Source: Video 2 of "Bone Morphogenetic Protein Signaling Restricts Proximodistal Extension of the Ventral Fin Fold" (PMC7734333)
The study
The authors ask what Bmp signalling does in the outgrowth of an unpaired fin, the ventral fin fold of the zebrafish embryo. They compare embryos given the Bmp inhibitor DMH1 with embryos given only the solvent, DMSO.

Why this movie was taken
It is the DMSO control for live imaging of the fold. The embryo is Tg(-3.5ubb:Cerulean-gmnn-2A-mCherry-cdt1) (Dual FUCCI): Cerulean (cyan) labels cells in S, G2 and M; mCherry (magenta) labels cells in G1. Single panel, confocal, anaesthetised embryo in agarose, one image every 15 min from 48 to 60 hours post-fertilization; the printed clock runs from 0 to about 11 h 47 min. Scale bar 30 µm. The body side (proximal) appears to be at the top and the free edge of the fold (distal) at the bottom; which side is anterior is not stated. The paper notes that the fold also contains melanophores (highly arborized) and macrophages, which it did not analyse as epithelial cells.

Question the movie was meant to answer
Over this period, what cell-cycle state are the control fold's cells in, do they divide, and does their position change?

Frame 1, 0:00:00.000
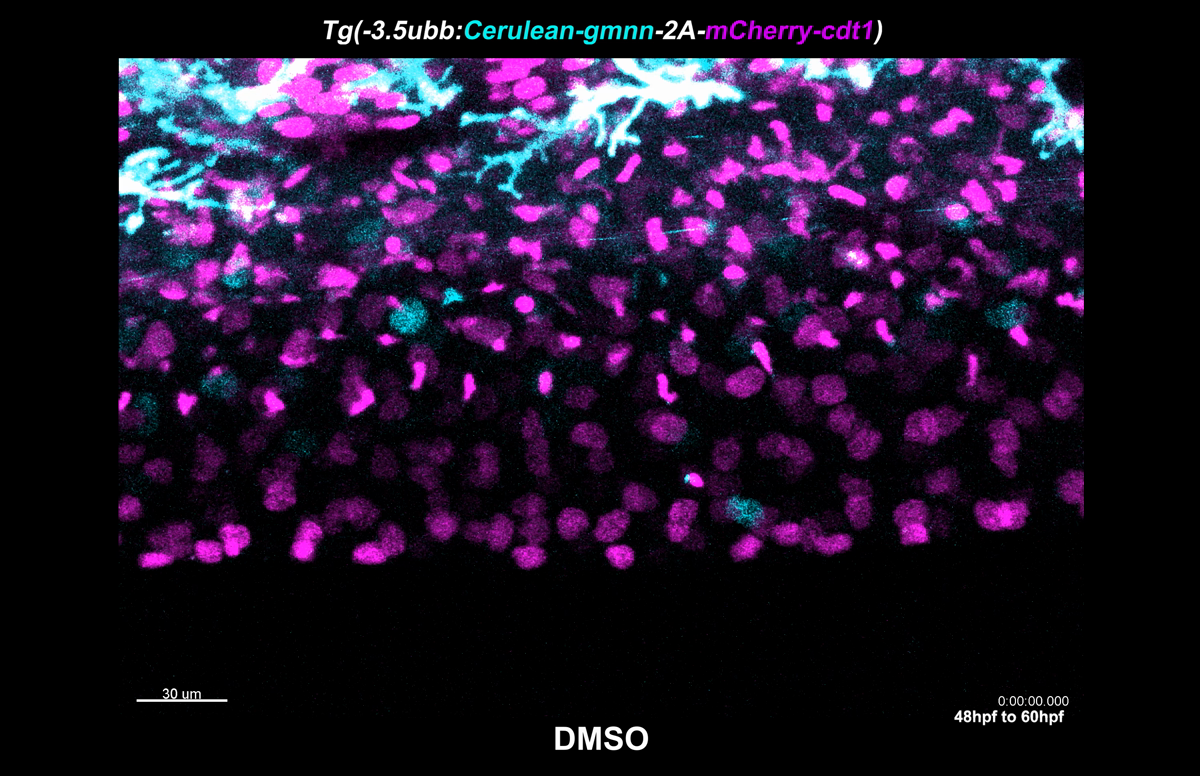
The ventral fin fold is a thin flap of epidermis: two epithelial sheets, each with an outer and a basal layer, folded back to back around a narrow matrix-filled core. From other work, the fold lengthens through cell shape change, rearrangement, matrix support and some division, while mesenchymal cells enter the core from the body. This control embryo will provide the baseline for division and cell movement when Bmp signalling is intact.

The reporter works through timed protein destruction. APC/C removes Cerulean-geminin from late mitosis through G1, and S-phase ubiquitin ligases remove mCherry-cdt1, so mCherry builds up the longer a cell stays in G1.

At 48 hpf most of the fold is in G1, out to its free edge, where almost every nucleus carries mCherry. Only scattered large, round nuclei carry Cerulean, mostly in the proximal half with one near the margin, so cycling cells are few and not gathered into a distal growth zone. The small, intense mCherry nuclei lined up mid-fold, several elongated toward the edge, are probably mesenchymal cells, and the large oval ones at the body may be muscle. The arborized proximal cells are melanophores; their signal fills whole branches, so it is not a nuclear cell-cycle readout.

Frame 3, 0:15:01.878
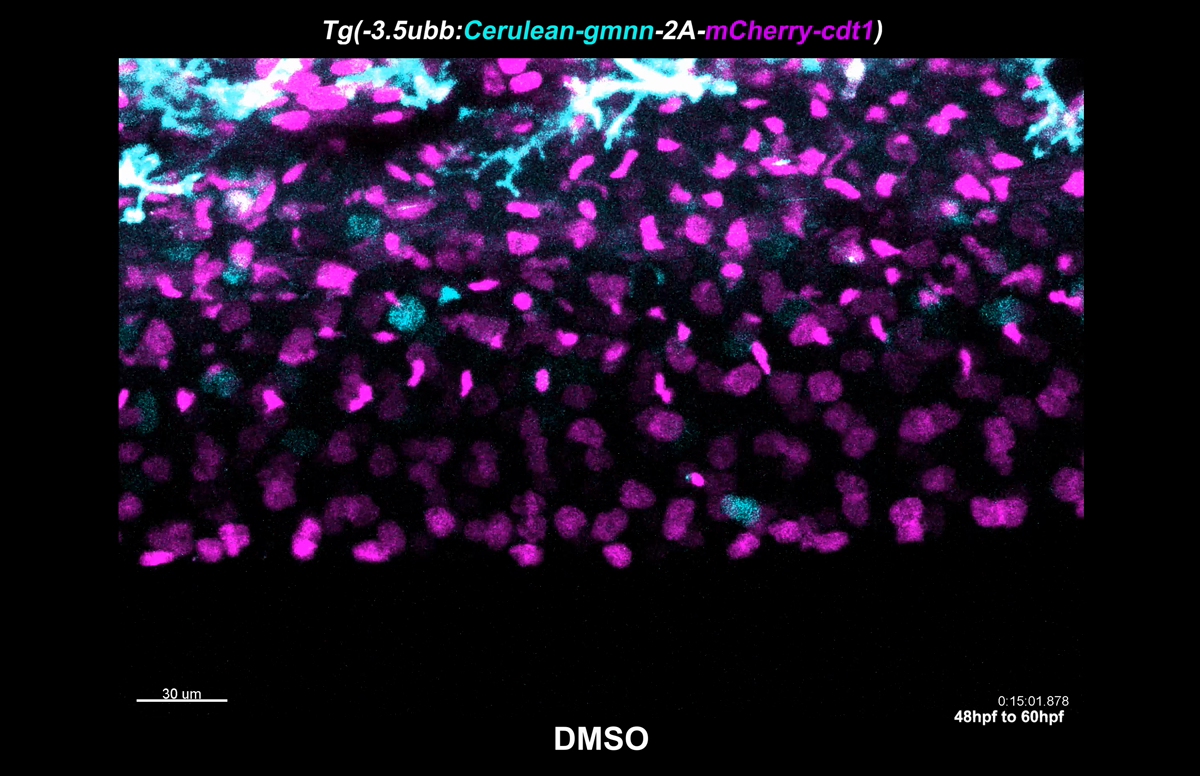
The fold's cells hold their cell-cycle state over these 15 minutes. The larger Cerulean nuclei, including the bright one in the proximal half and the lone one near the margin, remain single and intact, and the mCherry nuclei along the free edge still carry their G1 label. No cell visibly divides. That is expected if the Cerulean cells are partway through S or G2, which usually last hours; mitosis is short enough that a dividing cell may appear in only one or two frames.

The elongated mid-fold nuclei, the probable mesenchyme, make no clear advance toward the edge. They shift by a micron or two along with neighbouring epithelial nuclei, so the tissue has probably settled slightly rather than cells migrating through it. Near the body, several melanophore branches shorten or vanish. The cells may be retracting them, but nearby nuclei also change in sharpness, so a small focus shift could explain it, and could also explain the clearer Cerulean in some proximal nuclei.

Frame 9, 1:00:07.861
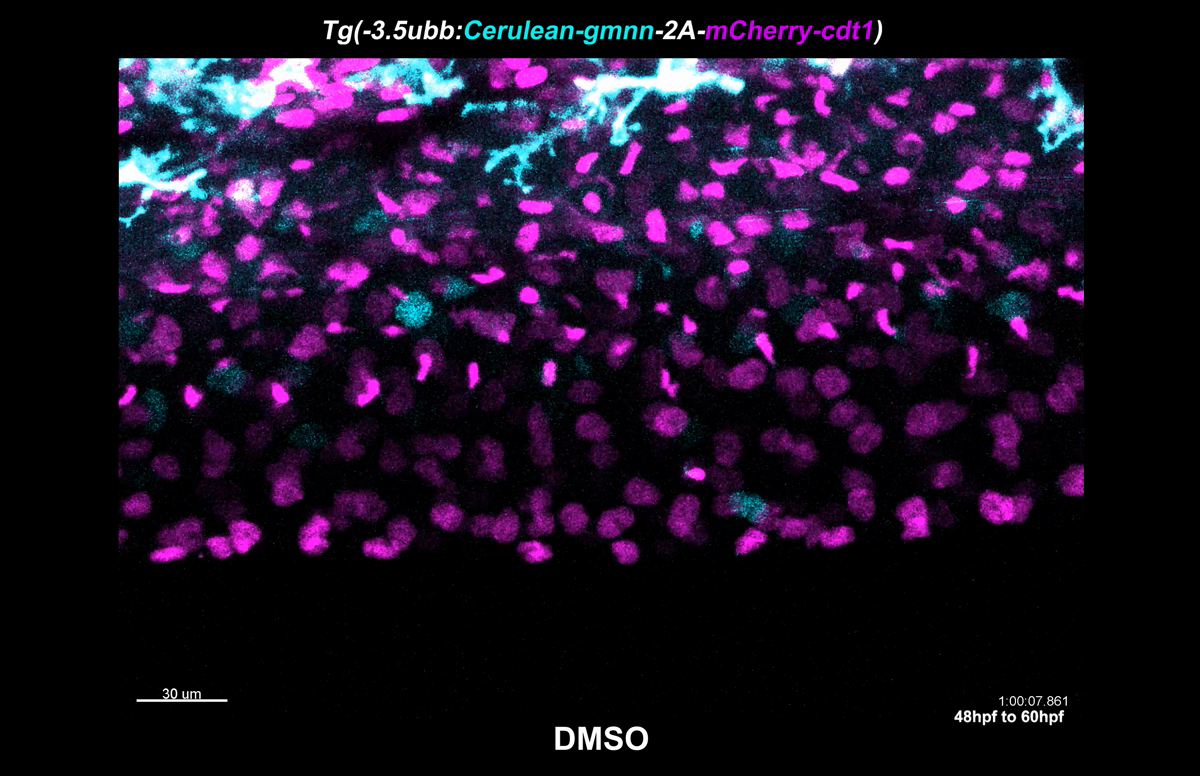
One mid-fold epithelial cell very probably completes mitosis. A broad, faint Cerulean haze fills its place until 0:45, as expected once the nuclear envelope breaks down and geminin spreads through the cell. At 1:00 two compact Cerulean signals about 13 µm apart, aligned along the fold, replace it. Geminin re-entering two daughter nuclei fits this better than motile cells or a focus shift, because both signals appear together while nearby nuclei stay sharp; one overlaps a mesenchymal nucleus, so some doubt remains. Closer to the body, a compact Cerulean nucleus beside an mCherry nucleus turns into a faint haze between 0:30 and 0:45, and may be entering mitosis too.

Most other cells keep their state: the bright proximal Cerulean nucleus and the one near the margin remain single, and the free-edge nuclei keep mCherry. Beside the bright nucleus, a compact signal becomes broader and fainter, which could be a motile cell or mitotic exit.

Epithelial and probable mesenchymal nuclei shift together by 2–3 µm, mostly along the fold and slightly bodyward, which suggests whole-tissue drift rather than distal migration. One small mCherry body near the margin lags about 3 µm behind its neighbours, so it may be moving independently. One melanophore's long branch persists, which argues against general retraction.

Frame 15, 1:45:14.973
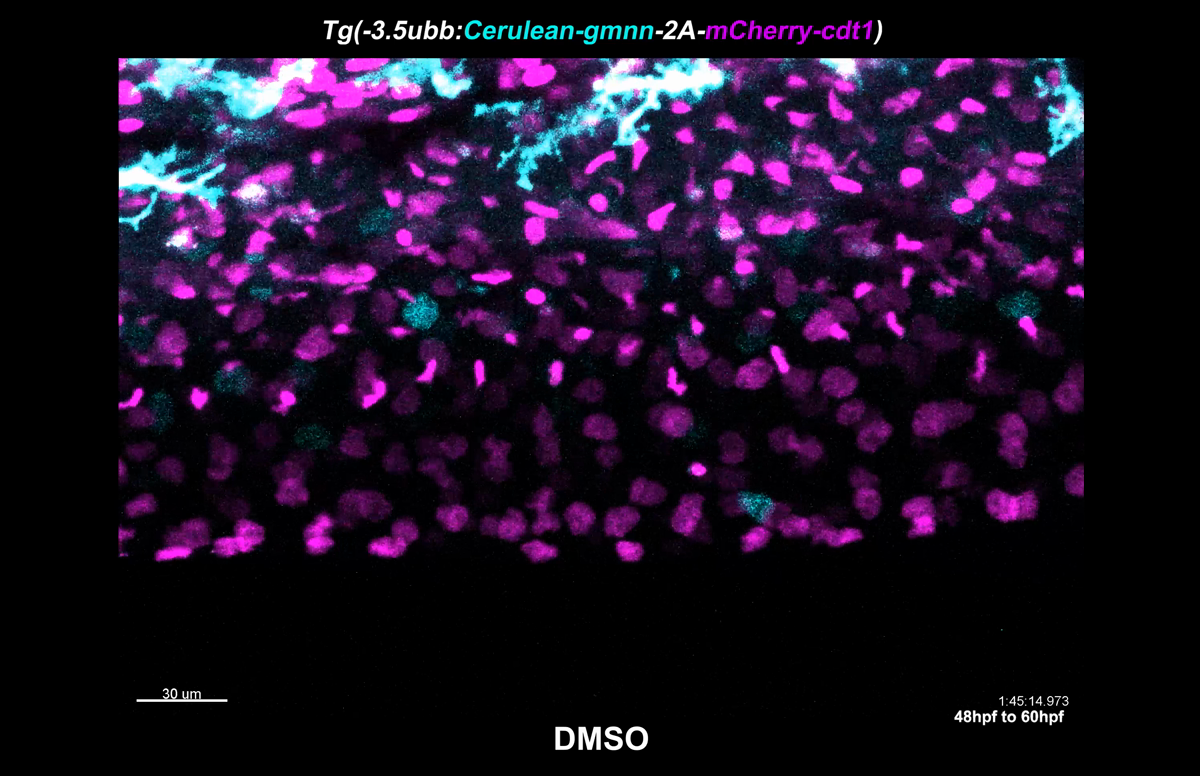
Epithelial divisions continue, spread through the mid and proximal fold. The mid-fold daughters brighten until 1:15, then lose nearly all their Cerulean-geminin by 1:45, as APC/C would do in early G1. Nearer the body, the haze left by a dispersed Cerulean nucleus resolves at 1:45 into two compact signals about 12 µm apart, lying roughly from body to edge: a second very probable division, about an hour after geminin spread. Farther along the fold, another proximal nucleus stays compact until 1:00 and is a broad haze from 1:15, so its envelope has probably broken down, though no daughters show yet. The bright proximal and marginal Cerulean nuclei stay single; the marginal one becomes slightly more compact. Other small proximal spots come and go more irregularly, as motile cells would.

One probable mesenchymal cell moves on its own. Its elongated mCherry nucleus jumps about 5 µm toward the free edge between 1:00 and 1:15, relative to the epithelial nucleus beside it, then holds there. Others of its kind drift with the tissue, so migration here is at least partly stepwise. Its mCherry stays bright, so it is probably moving during G1. The small mCherry body near the margin also changes shape and shifts bodyward against its neighbours, which strengthens the case for independent motility.

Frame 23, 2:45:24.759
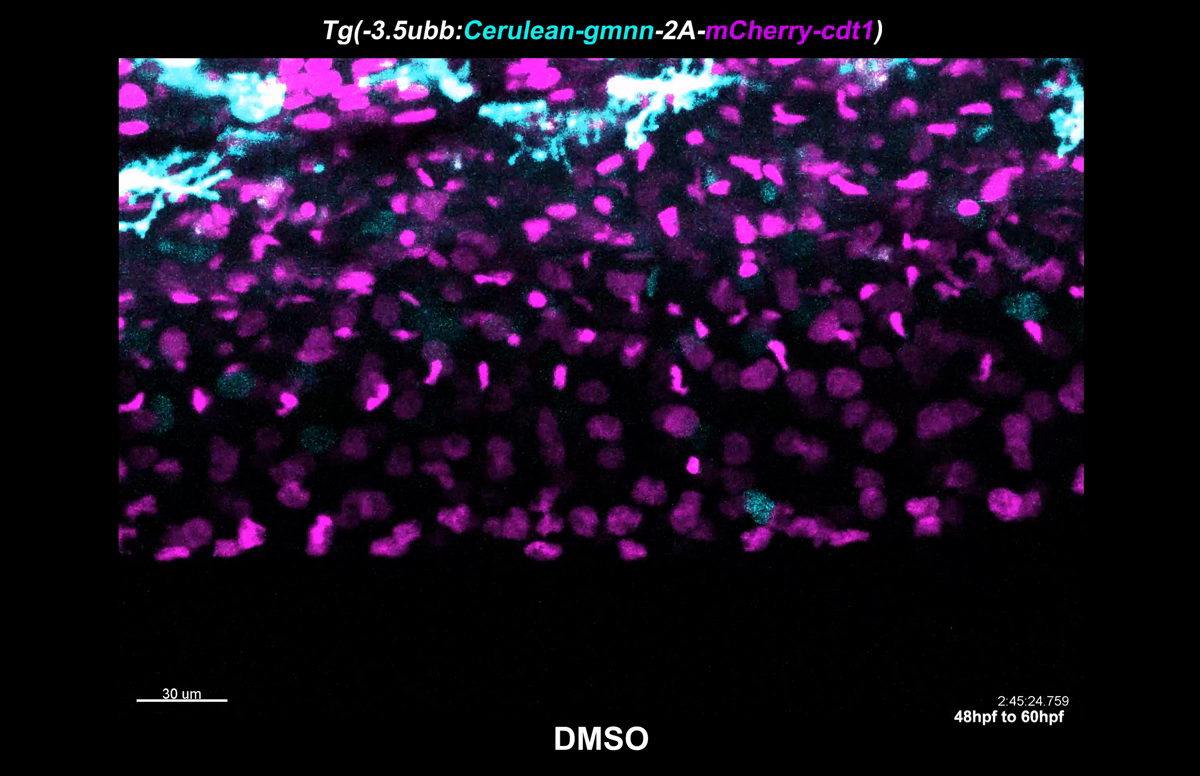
One epithelial cell probably finishes mitosis as another enters it. Proximally, the haze that replaced a Cerulean nucleus resolves at 2:15 into two compact signals about 12 µm apart, aligned along the fold, and both fade by 2:45; they are very probably daughters reaching early G1. The earlier proximal pair also fades, by about 2:15.

The bright proximal Cerulean nucleus stays compact until 2:30, then within 15 minutes its signal spreads into a broader, fainter patch in the same place. That is what nuclear envelope breakdown would do: geminin leaves the nucleus and dilutes through the rounded cell before APC/C destroys it. Nearby mCherry nuclei and other Cerulean nuclei keep their sharpness, so a focus shift is less likely. No daughters of this cell are visible yet. The marginal Cerulean nucleus remains single, and the free edge keeps its G1 label.

The mid-fold mesenchymal nucleus slips back about 2–3 µm after its step, so it shuttles rather than advancing steadily. Other proximal Cerulean spots lengthen, round up and relocate within 15–30 minutes, supporting motile cells, probably macrophages. One melanophore's long branch shortens and becomes patchy, so some local retraction now seems likely.

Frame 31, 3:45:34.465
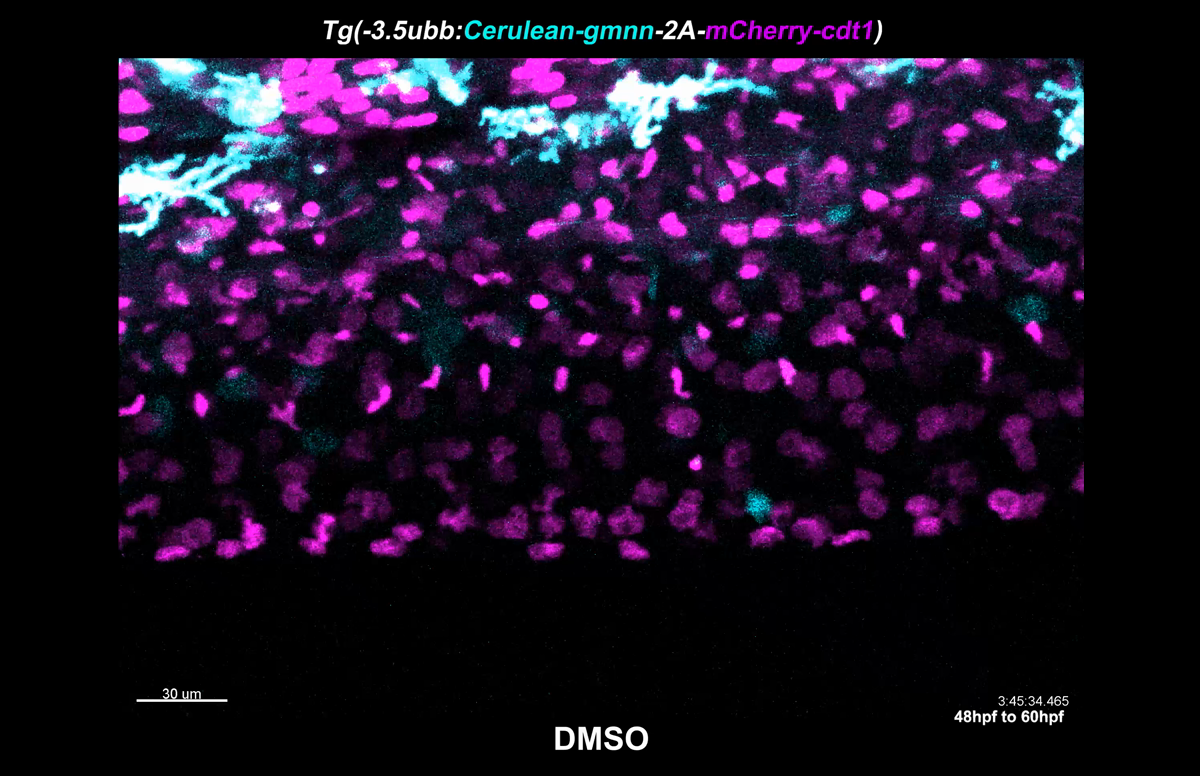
The bright proximal cell remains in mitosis, and two more epithelial cells probably join it. Its diffuse Cerulean patch persists for the whole hour without splitting, while neighbours stay sharp, so a slow mitosis fits better than tilting or focus. In the more distal mid-fold, another nucleus loses its compact geminin by 3:00, and two faint signals begin to gather around its old position by 3:45. A third, beside the motile mesenchymal nucleus, disperses into haze by 3:30.

One epithelial cell very probably passes from G1 into S phase. Its nucleus, next to the diffuse patch, loses nearly all its mCherry-cdt1 between 3:00 and 3:30 while neighbours keep theirs; the overlapping haze hides its Cerulean.

Near the margin, the lone Cerulean nucleus shrinks from about 69 to 46 µm² and brightens by about a third; it may be in late G2, but it is still single. Several free-edge G1 nuclei turn from round to indented or curved.

Mesenchymal movement resumes as a step: one elongated mCherry nucleus shortens and jumps 6–7 µm distally in the last 15 minutes. Another, farther along the fold, becomes branched.

Proximal Cerulean spots relocate within 15 minutes among fine streaks parallel to the body. The streaks probably come from blood cells crossing the scan, so some spots may be blood cells in the caudal vein plexus.

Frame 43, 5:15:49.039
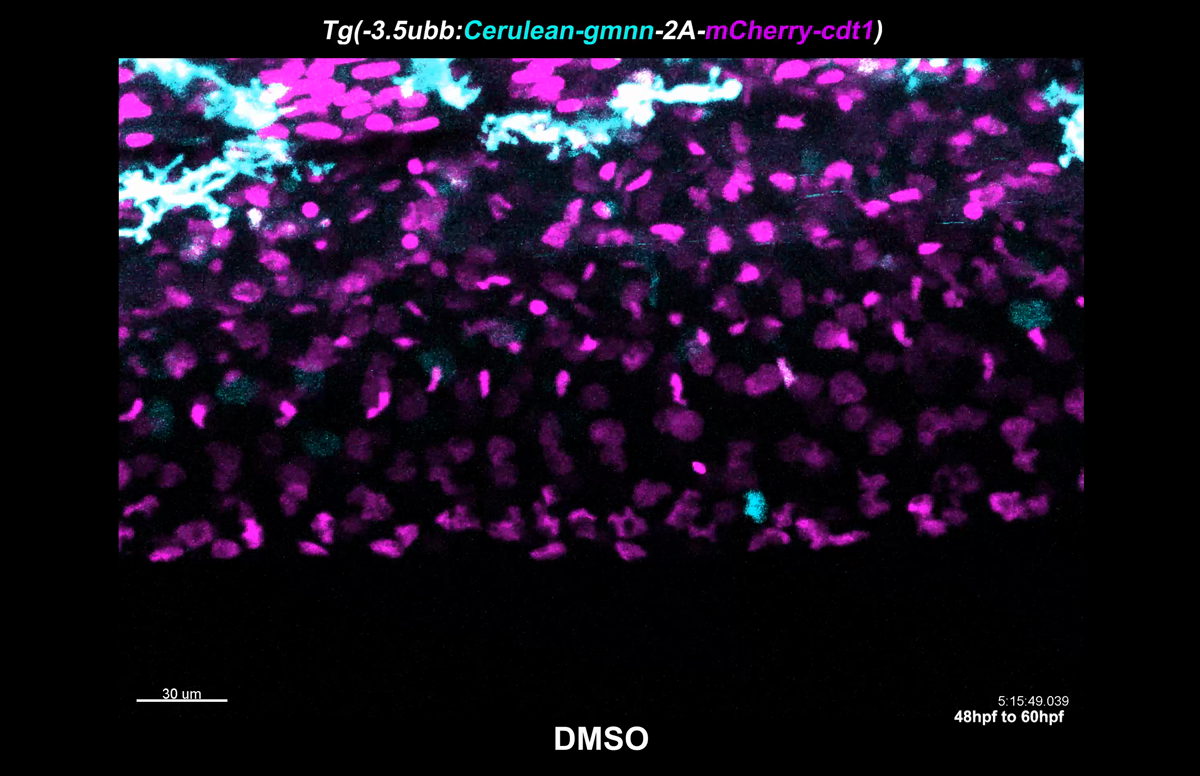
Four epithelial cells very probably divide, in the proximal and mid-fold. In the proximal cell with the long-lived diffuse patch, two compact Cerulean-geminin signals about 14 µm apart appear at 4:00, aligned roughly from body to edge. In the more distal mid-fold a pair about 15 µm apart along the fold is clear by 4:00. Near the motile mesenchymal nucleus, one haze gives a pair about 12 µm apart at 4:30; beside it, a nucleus compact until 3:45 disperses and gives a pair about 10 µm apart at 5:00. In each, geminin probably spread after envelope breakdown and re-entered the daughter nuclei 45–75 minutes later. Most of these signals fade within about an hour, as APC/C would do in early G1. Below the first pair, the round Cerulean nucleus that remains is not a daughter: it is the neighbour that had lost its mCherry, now gaining geminin in S phase.

One mid-fold mesenchymal nucleus gains Cerulean while keeping mCherry, consistent with G1-to-S transition, though an overlapping cell could mimic it. It slides back about 5 µm by 4:45 and jumps forward again at 5:00, so it shuttles. The marginal Cerulean nucleus brightens and elongates but stays single; late G2 still fits, though it could also be dying. The free edge neither advances visibly nor loses its G1 label.

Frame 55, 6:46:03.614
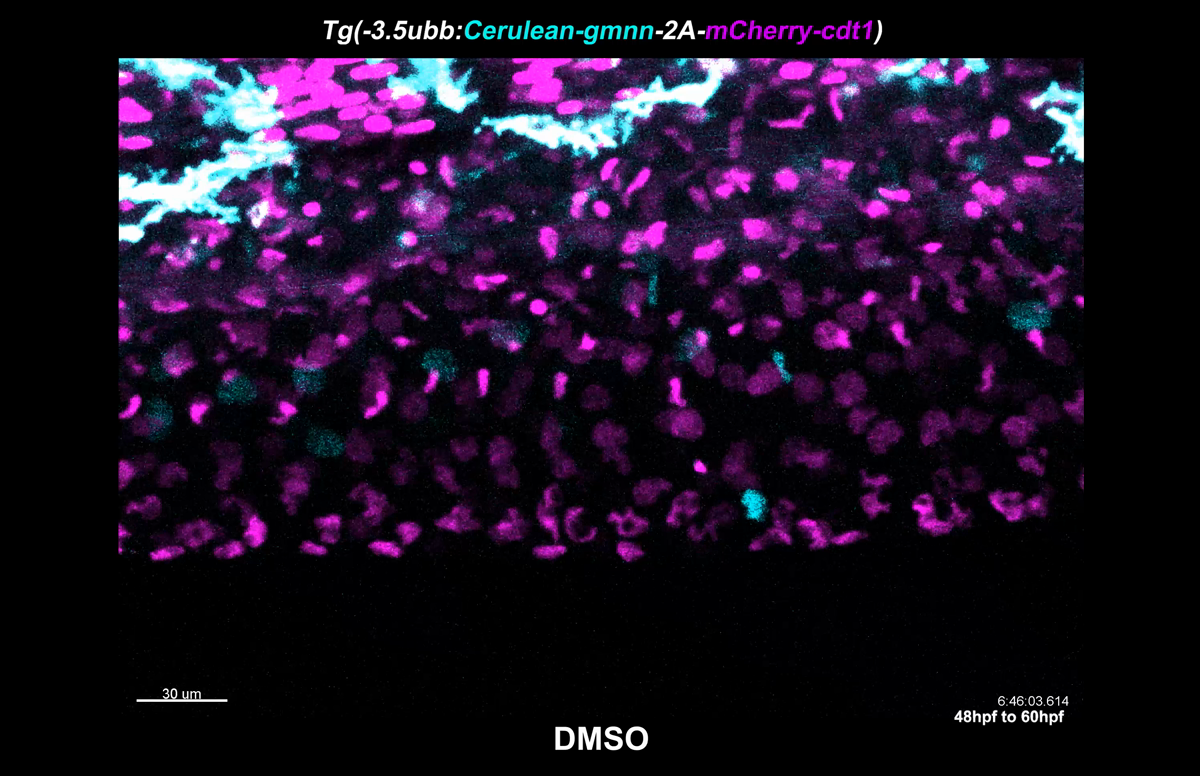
One mid-fold mesenchymal cell has very probably entered S phase. Its elongated nucleus carried both reporters at the start, then lost nearly all its mCherry-cdt1 within about 30 minutes and has stayed Cerulean-only for the following hour. At S-phase onset, S-phase ubiquitin ligases destroy cdt1 while geminin escapes APC/C and accumulates. A shared nucleus changing state fits this better than the overlapping cell I raised last time. The nucleus shuttles by about 5 µm along the body-to-edge axis without net advance, so this cell starts a new cycle while still mobile, and its mesenchymal neighbours keep mCherry. A second narrow Cerulean signal, pointing edgeward in the proximal fold, persists throughout and may be another cycling mesenchymal cell.

The epithelium shows no new division, and the last daughters lose their Cerulean by about 5:30. Several round mid-fold nuclei brighten by roughly 15–50%, including the one that lost mCherry earlier, as geminin should when cells progress through S and G2. The marginal Cerulean nucleus stays elongated and single. The free-edge cells remain in G1, their nuclei keep the indented or curved shapes they had already taken, and the margin does not visibly advance.

